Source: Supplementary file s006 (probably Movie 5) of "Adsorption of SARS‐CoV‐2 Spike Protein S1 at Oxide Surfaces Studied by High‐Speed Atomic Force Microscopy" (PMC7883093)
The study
The authors use high-speed atomic force microscopy (HS-AFM) in liquid to image recombinant spike subunit S1 on two ultrasmooth single-crystal oxides, Al2O3(0001) and TiO2(100), models for the native oxides of Al- and Ti-based objects. Three electrolytes are compared. There are no cells or virions.

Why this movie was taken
It covers one condition, labelled in the frame: 5 µg/ml S1 in 10 mM Tris, 165 mM NaCl, pH 7.5, on TiO2(100). This electrolyte roughly mimics airway mucosal secretions. Single panel, no fluorescence: colour is surface height, brighter being higher. In the paper's figure for the salt-free buffer the height range is 5 nm at 0 s and 12 nm later; the movie's own scale is not stated. The 0 s image is the cleaned substrate before protein; the first scan with protein began 120 s after injection. Each scan takes 51.2 s and covers 1 × 1 µm. Clock in seconds; scale bar 200 nm.

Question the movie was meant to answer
How does the TiO2 surface change over time after S1 is added in this salt solution?

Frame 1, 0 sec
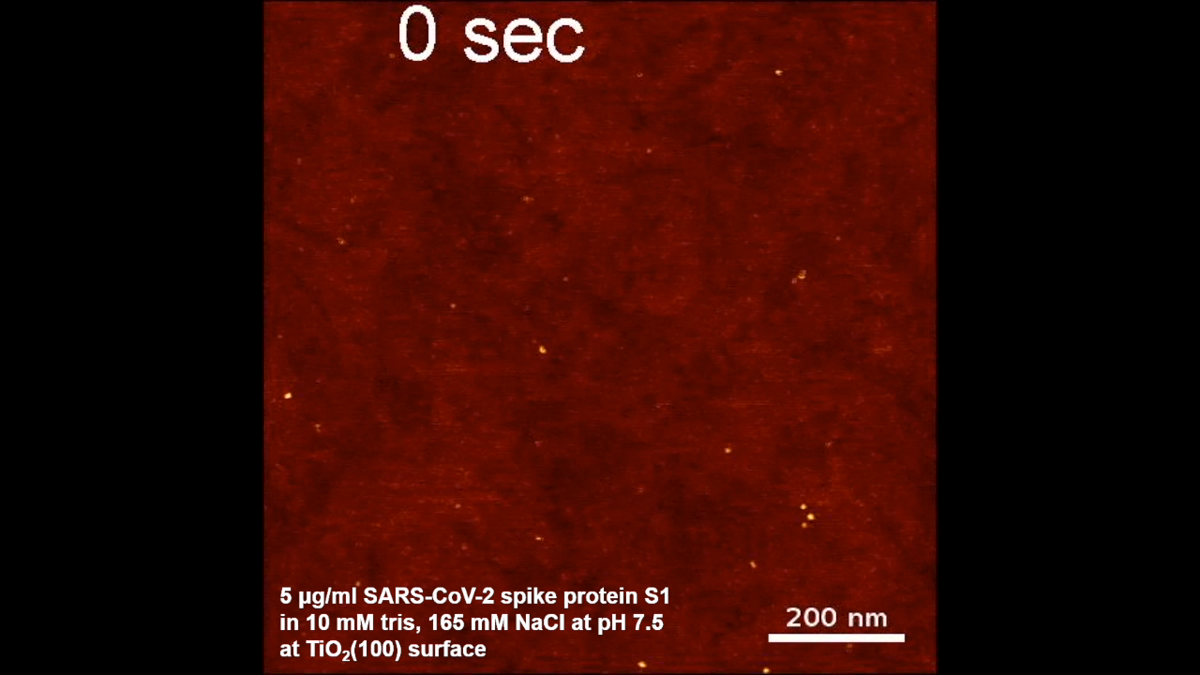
The system is a single viral protein meeting a mineral surface. S1 is the outer subunit of the SARS-CoV-2 spike, a glycosylated chain that carries the N-terminal domain and the receptor-binding domain. On the virion it sits on the membrane-anchored S2 stalk as part of a trimer and docks to ACE2. Here it is recombinant and free in solution, so any attachment reflects its own contacts with the oxide.

S1 should diffuse to the TiO2 and stick through electrostatic, hydrogen-bonding and van der Waals contacts, perhaps relaxing its fold afterwards. From other work, S1 probably carries a modest net positive charge at pH 7.5 and TiO2 a negative one. At 165 mM NaCl, ions confine such attraction to less than about 1 nm, and they also compete for surface sites. The experiment asks whether S1 still adsorbs, how fast, and whether it stays as single molecules or clusters.

No S1 is present yet. The cleaned crystal is nearly featureless, with faint height variation and a few isolated raised specks. These predate the protein, so they are probably residual contaminants or salt particles, and they set the background count against which later particles must be judged. Later frames may use a wider height range, so brightness alone cannot be compared with this one.

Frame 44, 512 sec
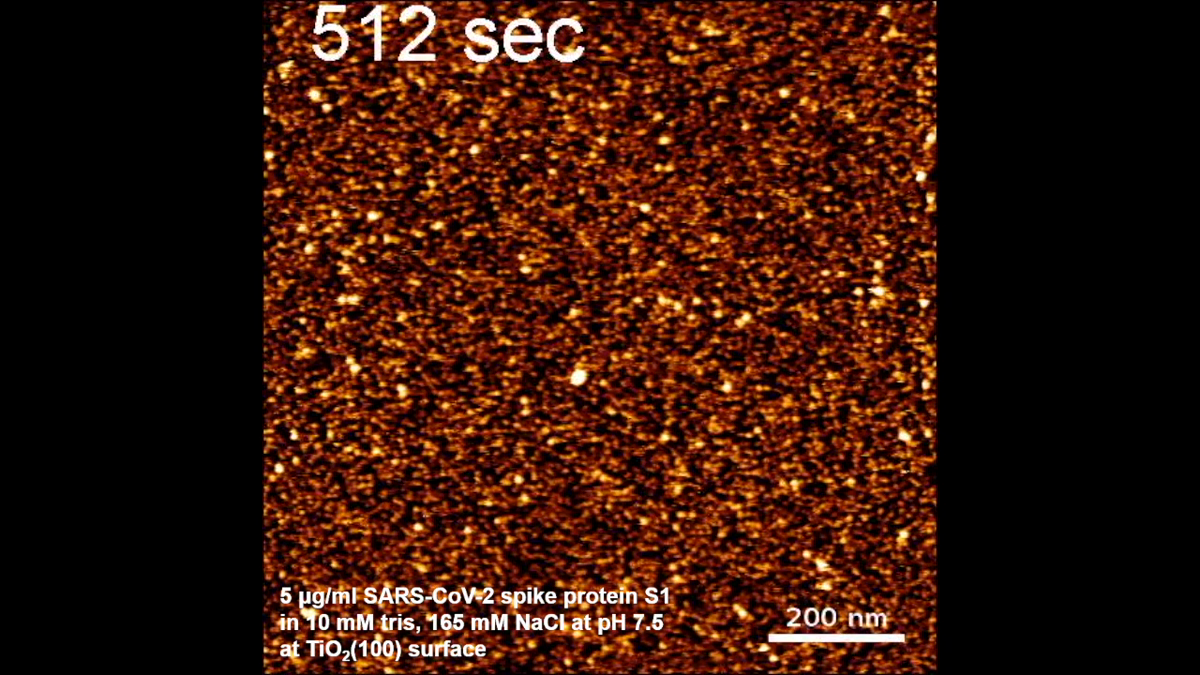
S1 has adsorbed densely across the TiO2, so 165 mM NaCl does not prevent attachment. By the first protein scan, at 51 s on the clock, closely packed grains roughly 10–15 nm wide already cover the crystal at about 3,000 per µm², far outnumbering the earlier specks. That scan began 120 s after injection, so the fastest phase was missed. I estimate that diffusion at 5 µg/ml could deliver a few thousand molecules per µm² in that time, so most arrivals probably stick.

Adsorption then slows: between 51 and 512 s the dark gaps shrink and the layer becomes more even, while grain width hardly changes. Late arrivals probably fill the remaining bare oxide; spreading of bound S1 could also contribute, and tip blunting could mimic some of it.

Scattered taller particles are probably S1 clusters or molecules on top of others. Nearly all stay in register from one scan to the next despite fast image drift of about 500 nm in total, so they are firmly held. The largest drifts into view by 102 s and is present ever after. Clusters do not visibly take over the layer.

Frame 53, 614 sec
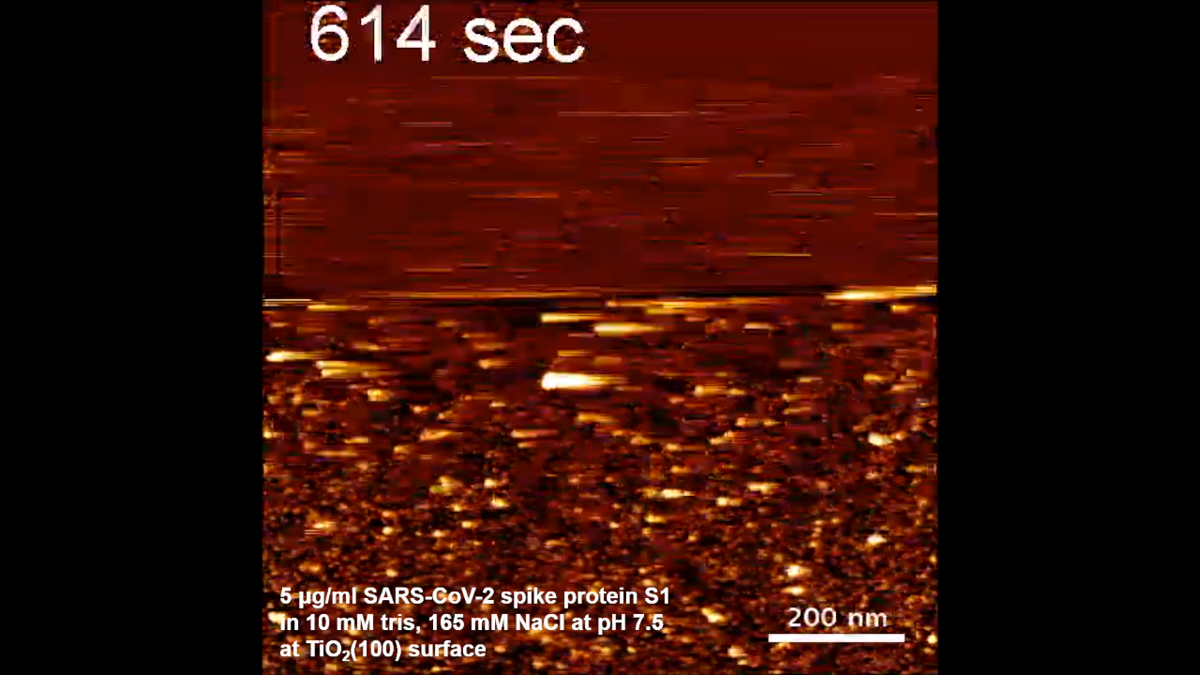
The S1 layer has probably reached a near-steady state on the TiO2. From 512 to 563 s the closely packed grains look much the same and the tall cluster near the centre stays put, with no sign of bulk desorption or cluster growth. Most accessible oxide is probably already occupied, so newcomers find few sites. Exchange of individual molecules cannot be excluded with one scan every 51 s.

At 614 s the bare-looking upper region is almost certainly not protein loss: its sharp edge follows the scan lines, and particles beside it trail sideways, as happens when the tip stops tracking the surface. The same central cluster is still there, though smeared, and grains reappear farther from that edge. Feedback drift or S1 fouling of the tip could be responsible, but the movie cannot distinguish them, so coverage cannot be judged from this scan.

One feature is new. About 100 nm from the central cluster, a tall streaked particle stands where the 563 s scan showed only ordinary low grains. S1 may have landed there, or the faltering tip may have shed protein; poor tracking alone could also exaggerate it.

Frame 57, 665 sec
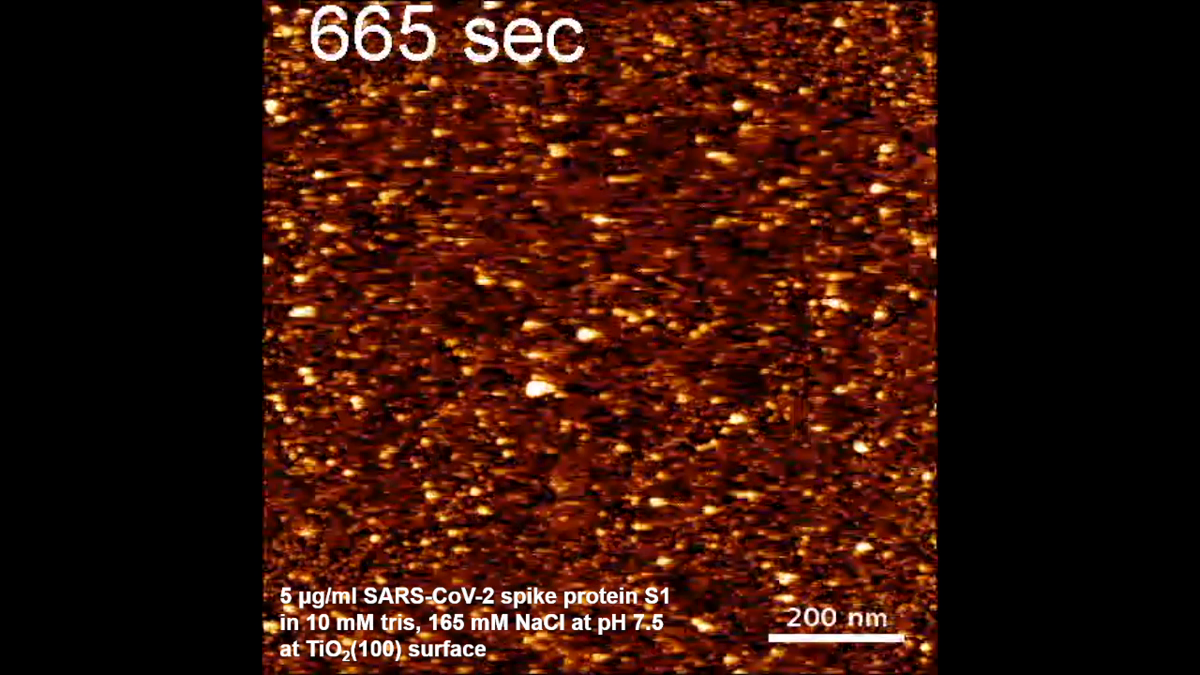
The S1 layer is still attached across the TiO2, and the protein-free look of the upper region at 614 s was indeed lost tip tracking. One scan later, grains fill that region right across the old edge. Fresh adsorption within about 51 s could in principle refill bare oxide, but a straight boundary along the scan lines fits a tracking fault far better.

The bound protein looks immobile on this timescale. The tall central cluster, the new particle beside it and several clusters in the lower right all reappear, displaced together by roughly 25 nm. That shared shift is drift, not diffusion of S1 along the oxide. Each cluster is probably held by many weak contacts at once, so losing a few does not free it, even in 165 mM NaCl.

The fault left changes, however. The new particle by the central cluster is confirmed, and other tall particles stand where there were only low grains at 563 s. They may be S1 deposited from solution or shed by the tip. Grains across the middle remain streaked and look sparser, so imperfect tracking could enlarge some of them, including the broader-looking central cluster.

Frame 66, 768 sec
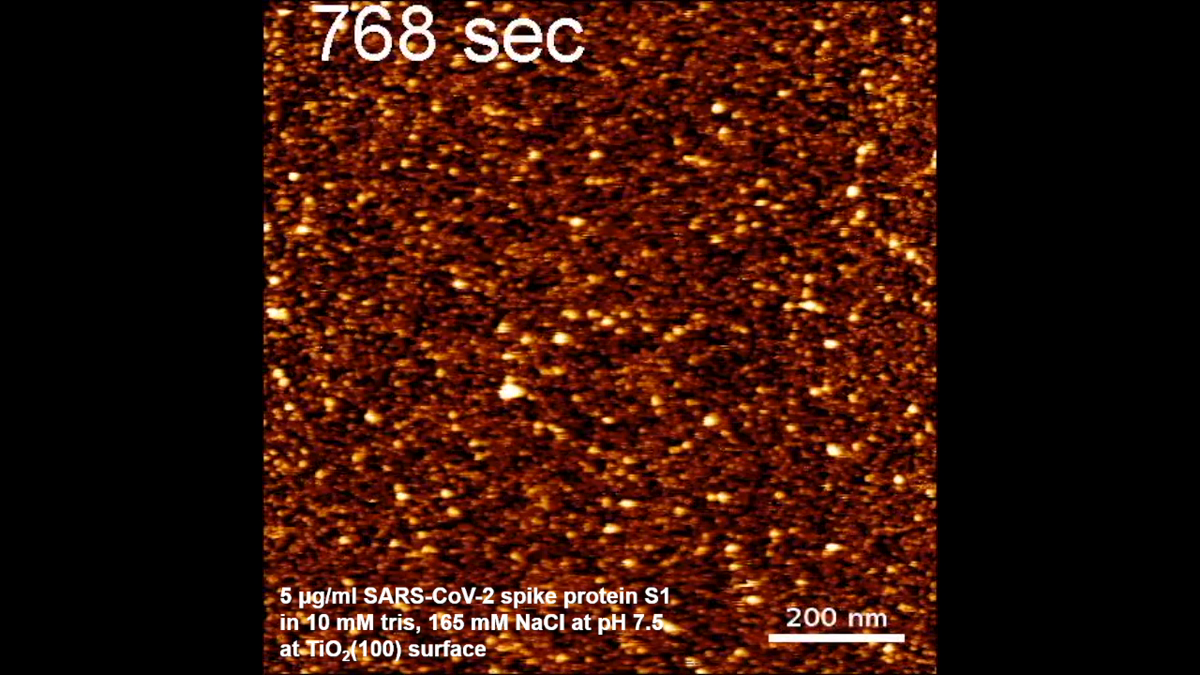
The S1 layer is intact and still close to saturation, and S1 has not visibly left the TiO2 in bulk. As tracking recovers by 768 s, closely packed grains fill the middle region that looked sparse at 614–665 s, though they still look drawn out along the scan lines. Adsorption could have added some molecules, but sharper tracking explains the recovery more simply.

The tall particles that appeared around the fault persist, so they are real. Another one emerges next to the tall particle beside the central cluster: it is absent at 665 s and prominent by 768 s, making a pair. S1 probably lodged there, from solution or from the tip. The central cluster and its neighbours share a drift of about 40 nm.

Small dark gaps persist between grains. In models of irreversible adsorption, immobile molecules land at random and block their neighbourhoods, so uptake stops while spaces too small for another molecule remain. S1 probably behaves similarly here: it cannot slide into tighter packing, and the grains show no obvious order. Whether the gaps are bare oxide or low-lying, spread protein cannot be read from height alone.

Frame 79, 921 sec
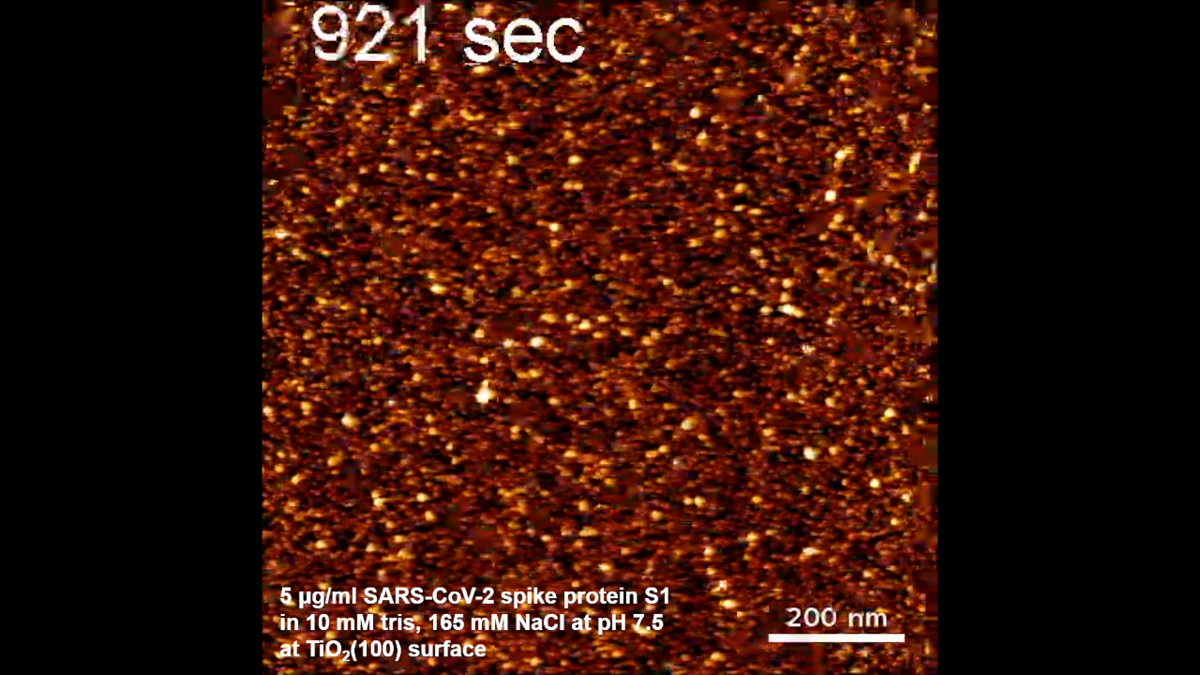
The S1 layer stays essentially unchanged over these 153 s, and its persistence argues against rapid exchange of the taller particles. After allowing for a shared drift of roughly 35 nm, the central cluster, the short row of grains beside it and about nineteen in twenty of the other tall particles keep the same arrangement. If bound molecules typically left within 150 s, more than half of these landmarks should have been lost or replaced. The taller particles probably stay bound for several minutes or longer. Lower grains also look alike from scan to scan, but movie compression carries fine detail over between these scans, so their exchange cannot be judged here.

A further particle becomes visible above the row from 819 s, probably late S1 or a grain gaining height.

The central cluster now looks slightly extended to one side, which could be an added S1 molecule or a changed tip shape. One tall particle to its right has faded to a faint remnant at 921 s. It may have partly detached or been disturbed by the tip, but video compression blurs that area, so neither counts as a secure event.

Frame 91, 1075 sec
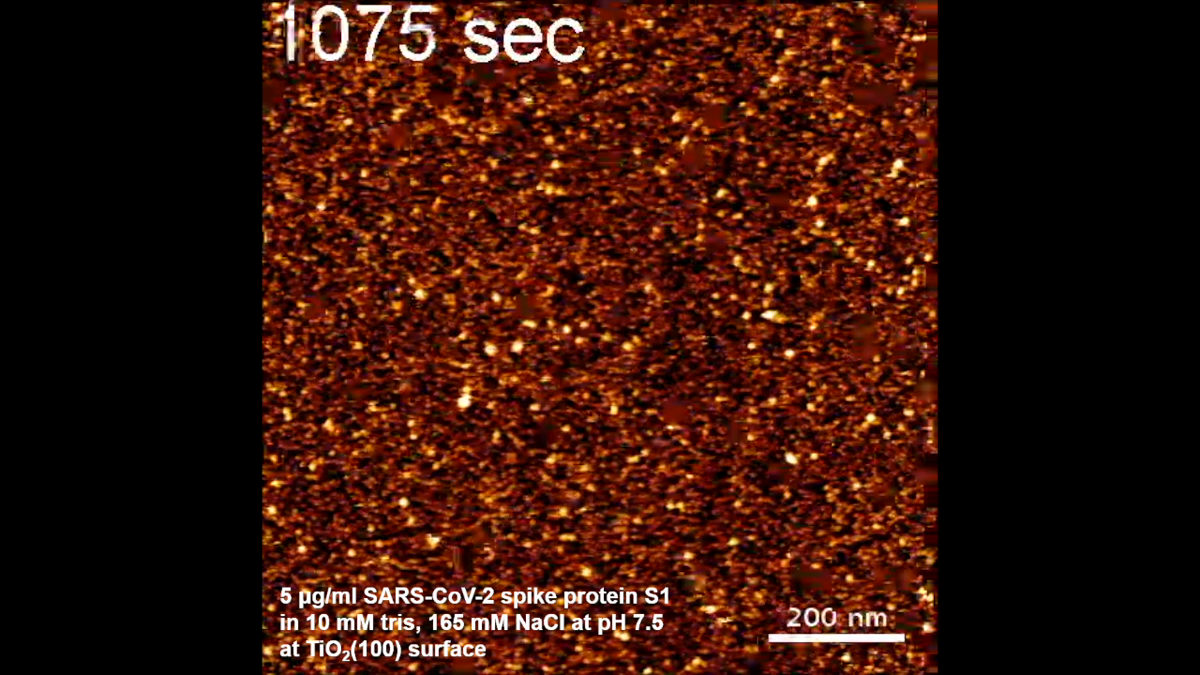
The S1 layer remains at near-steady state on TiO2, and its taller particles are now clearly long-lived. After a shared drift of about 30 nm, the central cluster, the adjacent pair and almost all other tall particles keep the same arrangement, so most have stayed bound for at least another 154 s. The finer grain from 972 s reflects recovered tracking, not newly packed protein.

Some S1 still arrives. Well below the central cluster, a tall particle is absent at 921 s, prominent at 972 s and unchanged to 1075 s. Another, near the top of the field, appears in the same step, and the particle above the row grows taller. S1 probably landed from solution, on the layer or in rare gaps.

The central cluster keeps its side lobe in every scan since 921 s, while the round neighbouring particles show none. That weakens the tip-shape explanation and favours a real particle lodged against it. The left member of the pair also looks slightly taller from 972 s.

The tall particle to the right that had faded at 921 s is distinct again, so its fading was probably an imaging loss, not detachment.

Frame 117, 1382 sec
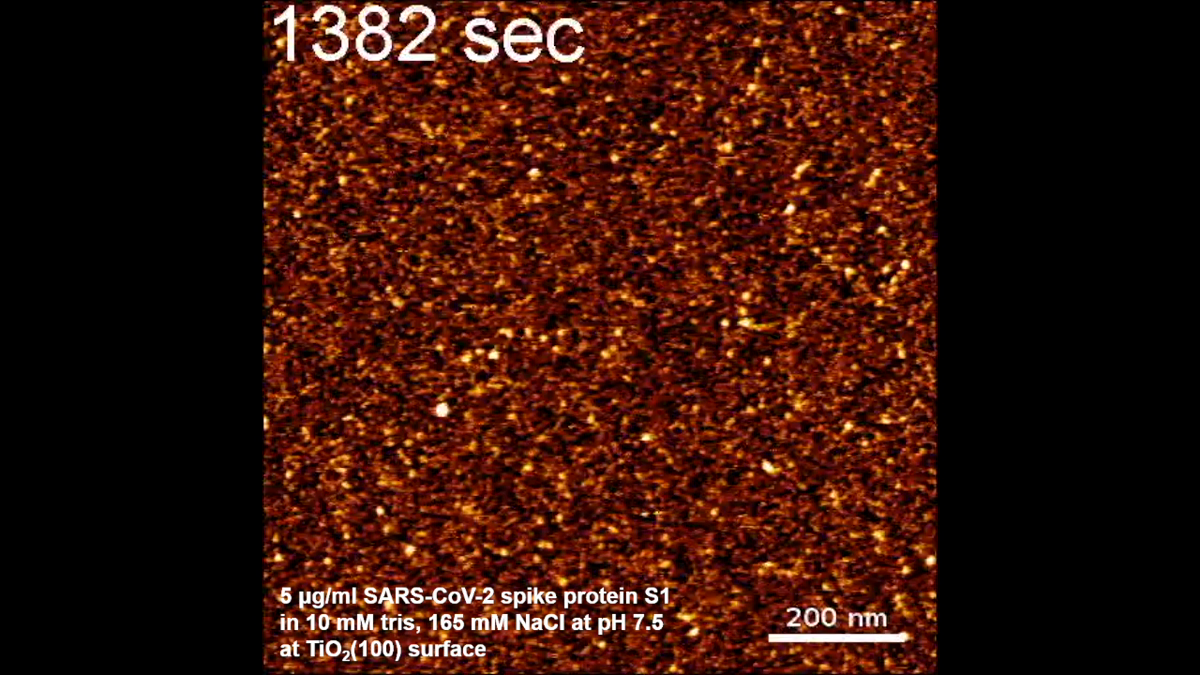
The S1 layer on TiO2 remains near saturation, but a few of its taller particles change. After a shared drift of roughly 35 nm in 307 s, the central cluster, the row of grains above it and some nine in ten of the other tall particles keep their arrangement. If they typically left within 300 s, over half should be gone, so the firmly bound S1 probably stays for much longer, presumably through many contacts per particle. The particle that landed below the central cluster also holds its place.

One loss stands out. The particle above the row, tall at 1075 s, weakens from 1177 s and merges into the layer by 1382 s, while its neighbours stay tall. Detachment, flattening or removal by the tip would each explain that. The left member of the pair dims only slightly, which proves nothing.

The central cluster's side lobe is gone from 1177 s onward; it may have detached or merged, so the earlier idea of a lodged particle is less secure. A few grains look taller only at 1382 s, too briefly to count as growth. The streaking at 1228 s is probably movie compression, since the same landmarks reappear afterward.

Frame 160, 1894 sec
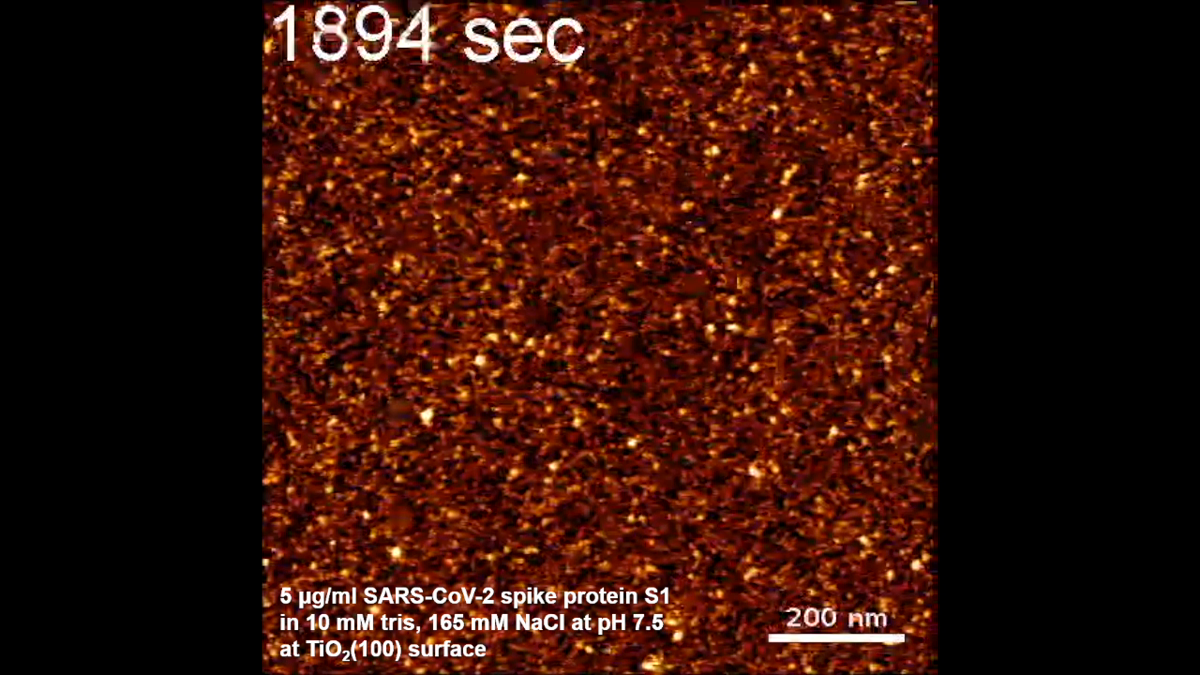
The S1 layer stays near saturation for another 512 s, and its taller particles look bound almost irreversibly on this timescale. After a shared drift of about 20 nm, the central cluster, the tallest grain in the row above it and about nine in ten other tall particles keep their arrangement. If such particles typically left within 500 s, more than half should be missing. The central cluster has now lasted about 30 min without growth, so S1 is not steadily piling onto it.

Small local changes continue in both directions. One tall particle appears above and slightly left of the central cluster by 1484 s, and another below and to its right emerges from 1638 s and is tall by 1792 s; both stay, so S1 probably still lands occasionally. The left member of the pair is lower from 1587 s onward, probably through partial detachment, flattening or tip contact.

The low grains also stand out less from their gaps than before. Gap filling or spreading of S1 would do that, but lost sharpness from the tip or compression is possible. The grain pattern itself still partly matches across the interval, so the lower layer is not wholly replaced.

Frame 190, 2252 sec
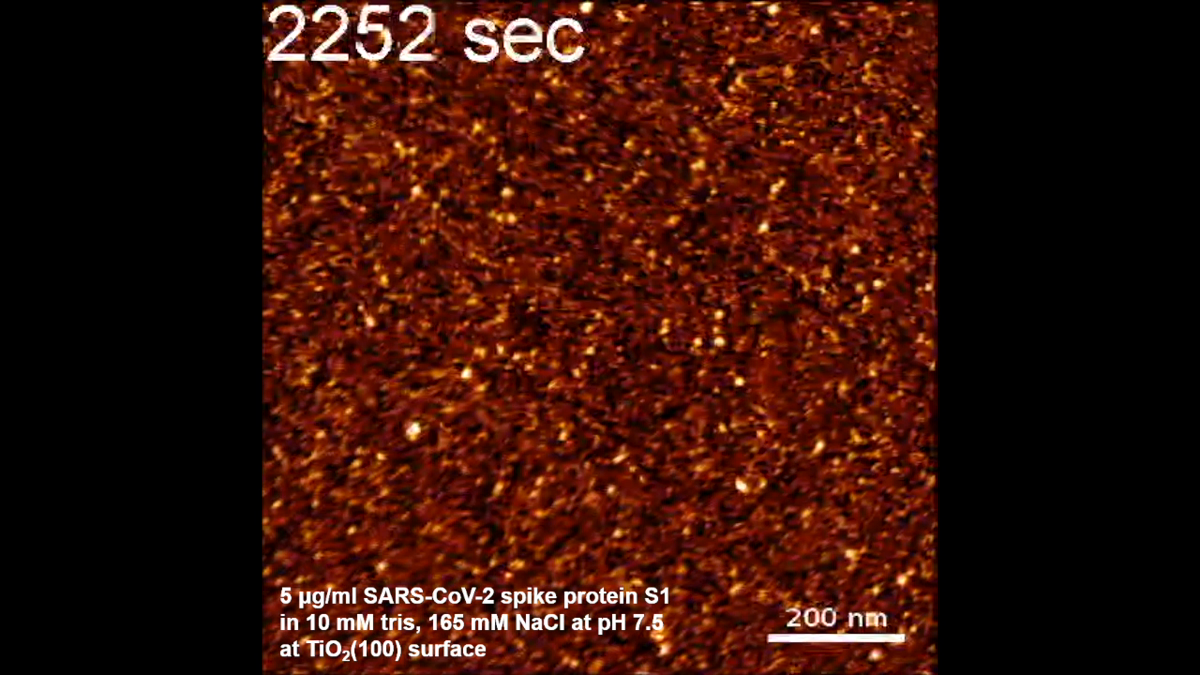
The S1 layer stays near saturation on TiO2, with one clear late arrival. High above the central cluster, about 350 nm away, a tall particle is absent at 1945 s, prominent at 1996 s and still there at 2252 s, while its surroundings barely change. S1 probably landed there from solution, perhaps as a small cluster or on top of bound protein.

The central cluster looks about a quarter broader from 1996 to 2150 s, with a faint lobe, but no taller, while the tall grain in the row above it keeps its size. S1 could have lodged against it, or bound protein could have spread sideways. The outline is then narrower by 2201 s, and movie compression carries shapes over between the 1996–2150 s scans, so this may rest on little more than one independent view and growth is unproven.

After a shared drift of roughly 30 nm, that grain, the trio to the right and most other tall particles keep their arrangement, so most bound S1 stays put. A particle below the trio looks prominent at 2252 s in one scan only. The layer's smeared grain then recurs at regular four-scan intervals, so it is probably compression, not disordering protein.

